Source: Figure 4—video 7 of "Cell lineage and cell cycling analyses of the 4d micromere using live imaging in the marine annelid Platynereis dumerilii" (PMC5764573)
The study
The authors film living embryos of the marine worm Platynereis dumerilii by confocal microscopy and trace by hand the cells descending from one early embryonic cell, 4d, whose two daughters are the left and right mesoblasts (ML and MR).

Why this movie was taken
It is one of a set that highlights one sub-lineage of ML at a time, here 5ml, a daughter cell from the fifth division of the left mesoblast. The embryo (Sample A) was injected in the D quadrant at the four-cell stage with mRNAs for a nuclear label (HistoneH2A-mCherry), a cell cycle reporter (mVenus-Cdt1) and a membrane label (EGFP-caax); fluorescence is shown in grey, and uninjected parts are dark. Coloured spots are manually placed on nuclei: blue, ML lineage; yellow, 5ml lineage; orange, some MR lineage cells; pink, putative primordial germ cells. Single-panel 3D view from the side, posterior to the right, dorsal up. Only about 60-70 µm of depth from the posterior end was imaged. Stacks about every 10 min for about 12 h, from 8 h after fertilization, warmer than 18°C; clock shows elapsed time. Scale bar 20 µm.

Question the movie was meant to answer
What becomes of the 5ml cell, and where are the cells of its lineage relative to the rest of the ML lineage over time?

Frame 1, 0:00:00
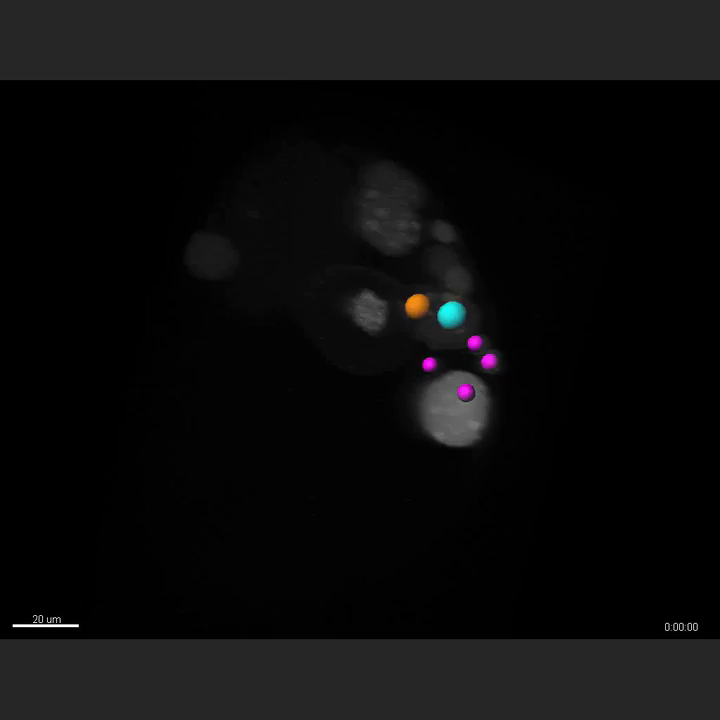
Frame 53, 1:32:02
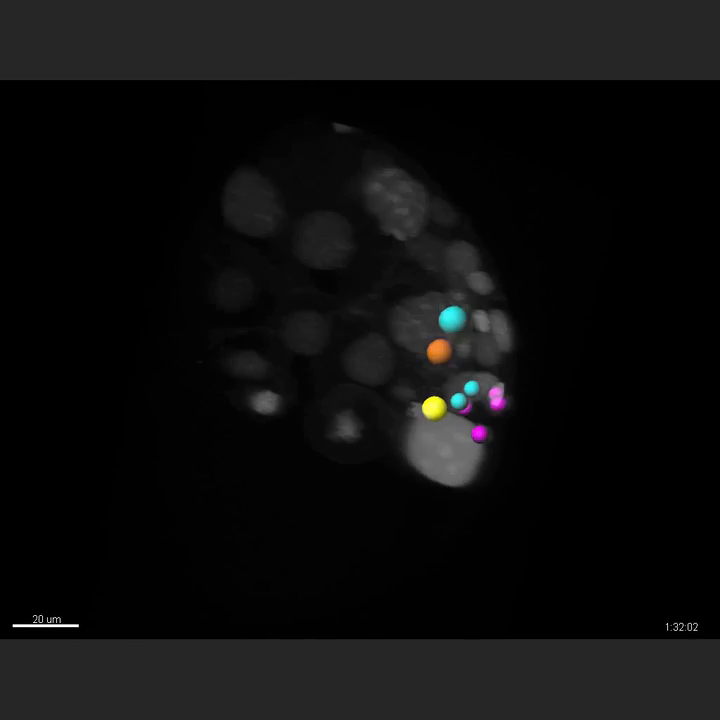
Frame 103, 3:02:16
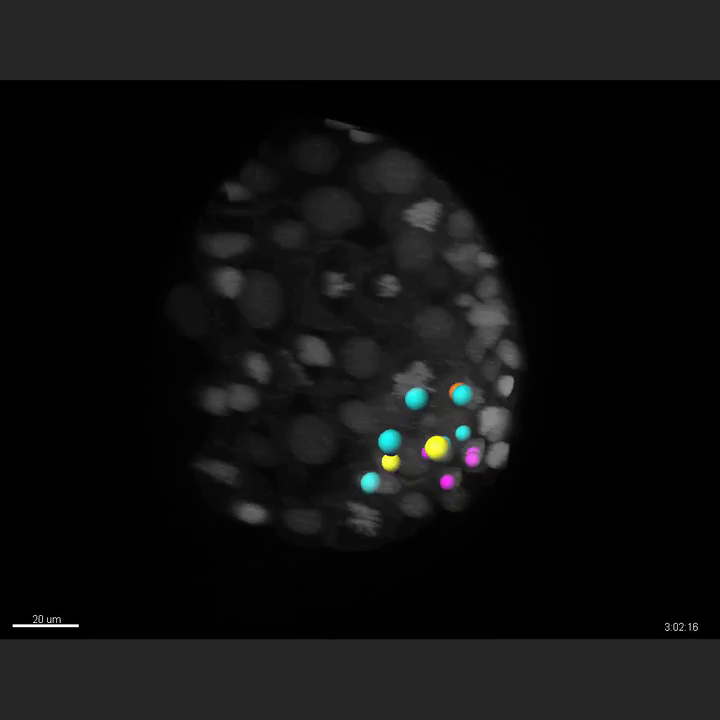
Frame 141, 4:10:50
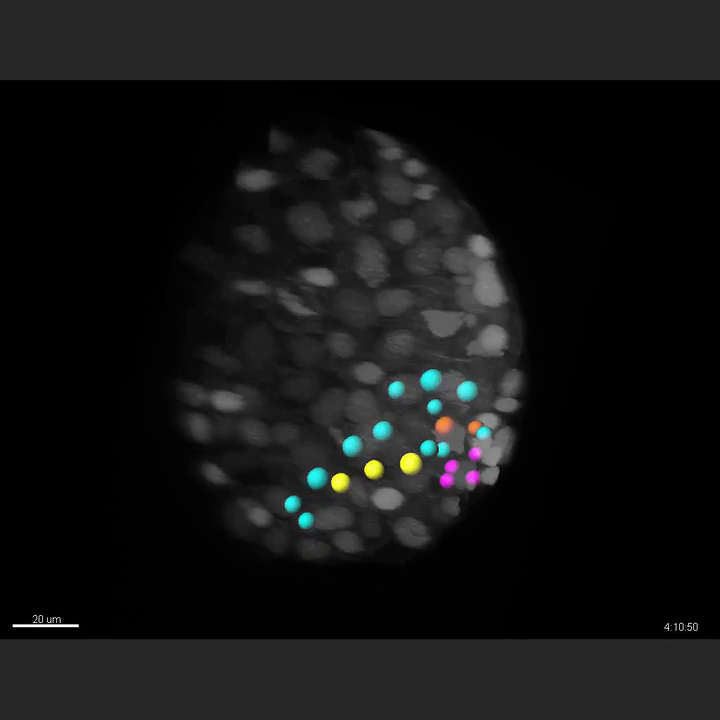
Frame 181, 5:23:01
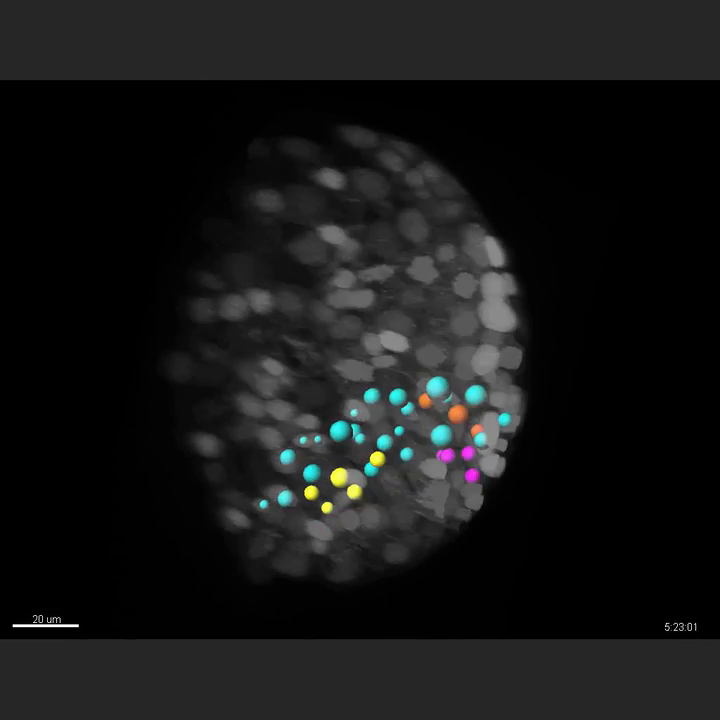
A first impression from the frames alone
3ml and 4ml are born about half an hour apart but divide in the same short interval. Seen: 3ml and 4ml appear one after the other early in the movie, stay single while ML and 6ml divide several times, then both are doubled between 4:10 and 4:21. If each cell ran an identical timer from its own birth, their divisions should be offset by about the birth interval. Inference: the hold may be released by a shared signal or by embryonic age, with position beside the germ cells as one possible influence. Alternatively, 4ml's timer is simply about 20 minutes shorter and the match is a coincidence. Release is also followed by both clones leaving the germ cells, so re-entry into the cycle and departure may be linked.

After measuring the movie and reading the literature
Two small cells divide together, cause untested
In one filmed worm embryo, two small mesoderm precursor cells born about 30 minutes apart both wait about four hours and then divide within the same ten-minute gap; the timing is already drawn in the paper's lineage tree, and coincidence between two cells with slightly different cycle lengths explains it without a shared release signal.

The tests that would decide the cause could not be run: there is no second embryo or right side with 3ml and 4ml traced through division, no cell cycle reporter trace for them and no perturbation. What follows rests on one pair of cells in one embryo.

The left mesoblast of Platynereis buds off a series of cells. The first two become arrested germ cells, 3ml and 4ml are small cells of uncertain fate, and the later, larger ones each found a segment. The first reader noticed that 3ml and 4ml are born one after the other yet divide together, and suggested a shared release.

The observation is correct. In the movies that colour each clone, 3ml appears at time step 2 and 4ml at step 5; each is single at step 26 and a pair at step 27. The paper's raw panels show the two births at 0h10 and 0h40, and a posterior view agrees for 3ml. The waits are about 250 and 220 minutes.

The inferred release is not needed. Its null, one timer from birth, already fails: from 3ml to 8ml the first cycle lasts about 25, 22, 11, 5, 5 and 5 steps, and all four later-born cells divide before 3ml and 4ml. A 3-step shortening happens to cancel the birth offset. The paper calls 3ml and 4ml small; in a snail many of the longest cycles belong to small daughters, and in C. elegans cycle length rises as size falls in some lineages. That size acts here is inference, and the nearly equal spots of 3ml and 4ml do not support it within the pair.

Some results go against a local germ-cell cue. Four of 15 mesoblast-lineage cells divide in that step, including a segmental 6ml cell, and the 3ml and 4ml daughters then fall out of step. Other results go against pure coincidence. The gain of four cells is the largest among steps 24 to 31, against a mean of about 1.5, although 3ml and 4ml are half of it; the drop from 22 to 11 steps makes 3ml and 4ml look like a separate class; and some sister cells nearby are tightly synchronous. An age-dependent release is therefore not excluded.

The paper's trees already draw the two divisions at one level without comment in the passages read. Departure of both clones is stated in the text, but nothing links it to division. Interest is low until Samples B and C are traced.

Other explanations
1. Shared local cue near the germ cells (about 8%). For: both cells lie beside the germ cells and divide in the same step. Against: the germ cells do not divide (paper), a 6ml cell away from them divides in the same step, and the daughters of 3ml and 4ml are not in step next time (about steps 37, 39 and 46; one 3ml daughter is lost undivided). The last point weighs only against a lasting cue, not a one-off release.
2. Embryonic-age release acting on both cells (about 17%). For: both are held far longer than 5ml to 8ml, and end in one step. Against: nothing direct; it is untested. A general mitotic burst is only weakly supported: that step has the largest gain nearby (+4 against a mean of 1.5), but without 3ml and 4ml it is +2, close to the mean.
3. Tracing artefact (about 5%). For: manual spots over small deep nuclei, which the spots hide, and all views share one tracing. Against: births are visible in raw images and two colour-coded movies and the published tree agree.
Departure linked to cycle re-entry: the paper states that both clones drift towards the animal pole; no test here links this to division.

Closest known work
PMC5764573 (source, opened): same cells and same timing, drawn in the tree; differs in not remarking on it. Nothing measured here is new beyond reading the two divisions off together.
PMC2676505 (Ilyanassa lineage, opened): nearest separate paper. In a snail, many of the longest cell cycles occur in small daughters of highly asymmetric divisions, and the small 4d daughters were never seen to divide. Same: long waits in small daughters. Differs: species, and no pair converging on one division time in the passages read.
PMC4309120 (C. elegans, opened): cycle duration rises as cell size falls, by a power law that differs between lineages and is weak or absent in some. Same principle; different animal.
PMC3348064 (Platynereis germ cells and growth zone, abstract only, not opened): concerns the arrested neighbours, not 3ml/4ml.

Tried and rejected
Sample A in colour: 3ml and 4ml are unlabelled and overlap other nuclei, so no mVenus trace. Sample B: cells not identifiable, so no replicate. Mitotic figures under the spots could not be seen because the spots cover the nuclei. Colour-threshold detection also picks up orange MR spots, so only tracks checked by eye in checks were used. Burst test: counts match the eye counts of 15 and 19, but undercount overlapping spots and dip at steps 23 and 30, so the +4 was not given a p value; it came out mildly against pure coincidence. No formal null for a same-step coincidence was computed.

